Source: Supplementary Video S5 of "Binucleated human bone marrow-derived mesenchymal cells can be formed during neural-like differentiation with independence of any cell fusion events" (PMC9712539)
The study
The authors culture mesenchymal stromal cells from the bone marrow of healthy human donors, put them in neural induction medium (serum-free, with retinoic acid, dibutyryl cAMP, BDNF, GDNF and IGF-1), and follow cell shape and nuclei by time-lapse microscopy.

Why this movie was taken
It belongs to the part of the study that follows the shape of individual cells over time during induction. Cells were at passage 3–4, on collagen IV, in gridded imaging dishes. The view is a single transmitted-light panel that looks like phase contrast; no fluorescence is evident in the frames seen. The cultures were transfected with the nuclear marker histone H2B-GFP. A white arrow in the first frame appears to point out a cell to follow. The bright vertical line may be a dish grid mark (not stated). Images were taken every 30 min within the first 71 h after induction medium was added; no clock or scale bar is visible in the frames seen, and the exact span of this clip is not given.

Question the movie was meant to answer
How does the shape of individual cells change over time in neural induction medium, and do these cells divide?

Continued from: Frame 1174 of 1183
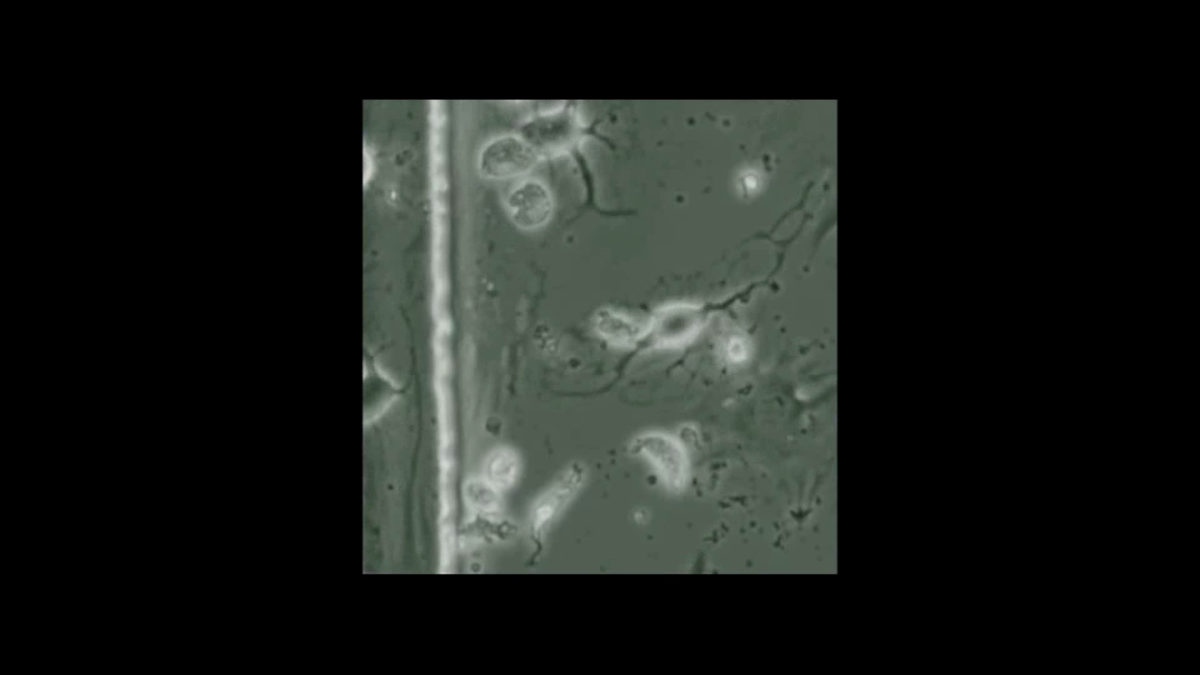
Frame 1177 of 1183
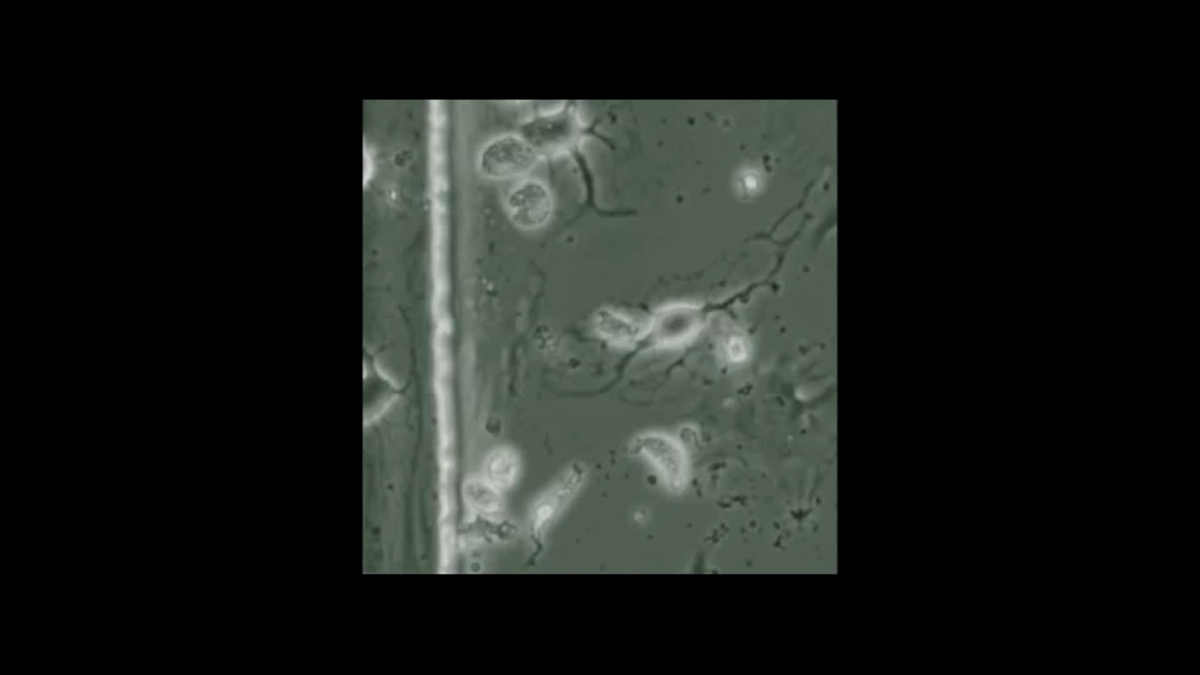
No new state of the cells is recorded here: this interval still shows the single 30-min image reached at the previous note. The unchanged outlines therefore say nothing about whether adhesion and cortical tension are balanced, or whether any arm has become stable.

The image is the movie's last, and it fixes the end point. The central cell has an upright, compact body with a looped upper-right arm and re-forked opposite arms, so the arrowed cell ends in a neuron-like outline after being flat, round, flat, branched and flat again. The upper-right arm remains only a candidate for active growth. The top cell keeps its dark bent arm, with the two granular bodies whole and separate beside it; the flat cell below the central one is spread, and the condensed neighbour is small and bright. No cell shows a mitotic furrow or a daughter pair.

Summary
These mesenchymal stromal cells appear to balance adhesion against cortical actomyosin tension, and their shape follows whichever prevails. The movie holds 142 distinct images, so at one every 30 min it covers about 70.5 h. Cells begin flat and parallel, then retract one by one from frames 1 to about 400 (0–24 h). Cytoplasm gathers around surviving anchors, giving neuron-like outlines within hours, and most cells then round up. Serum withdrawal and cAMP signalling probably contribute, but this movie does not test them. Through about frame 472 (28 h), rounded cells mainly form and absorb lobes. Many lobes last longer than ordinary blebs, and in H2B-GFP-labelled cells under neural induction such lobes are pushed out by the moving nucleus (PMC10848534), so nuclear movement is the likelier cause here, although no nuclear signal is shown.

From frames 472 to 772 (about 28–46 h), at least four cells re-spread. The central cell is the arrowed one, followed image by image from its first collapse until it re-spreads. It is flat from about 31 to 40 h, round or branched until 52 h, flat again from about 53 to 56.5 h, and branched from about 57.5 h to the end, with a compact, bright body and long, branched arms. Other cells detach or apparently die.

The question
The movie answers the shape question clearly for the cells that can be followed, and the division question partly. Shape is reversible and unsynchronised. The central cell goes from flat (frame 1) to round (274), flat (574), branched (772), flat again (about 881–939), and branched at the end (1177). Most early arms are remnants of retraction; even the slender cell's early re-extension ran along the line of its own former process. The late upper-right arm (1139–1173) is the best candidate for active growth, but it is unproven.

No division is visible in any interval. Touching bodies (772, 1177) arrived separately, and waisted or lobed cells never split. However, few cells are followed, some leave, and transmitted light cannot exclude DNA synthesis or nuclear division without cell division.

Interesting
First, cells may reuse old anchorage. Arms often thicken along faint fibres left by earlier arms, and two cells re-spread toward existing fibres. Retraction fibres could therefore store shape and guide later processes, as they guide daughter cells re-spreading after mitosis (PMC7614879). I am moderately sure. Imaging membrane and paxillin markers every few minutes, then cutting fibres by laser, would test it.

Second, the central cell's late arms differ from its first ones: they are longer, more branched and looped, and one tip advances about a cell-body width in some 2 h while the body moves the same way. Active growth could be replacing retraction. I am not sure, because much of that arm was visible as a faint line before it thickened, and an older line reached about as far nearby. Tracking microtubule plus ends and growth-cone actin, with low-dose nocodazole, would distinguish these.

Third, neighbours in the same medium diverge: some re-spread, the lower-right cell vanishes, and another shrinks and condenses. Adhesion strength or stress could set fate. The divergence is clear, but its cause is a guess. Live caspase and membrane-integrity reporters, combined with varied collagen IV density, would test it.

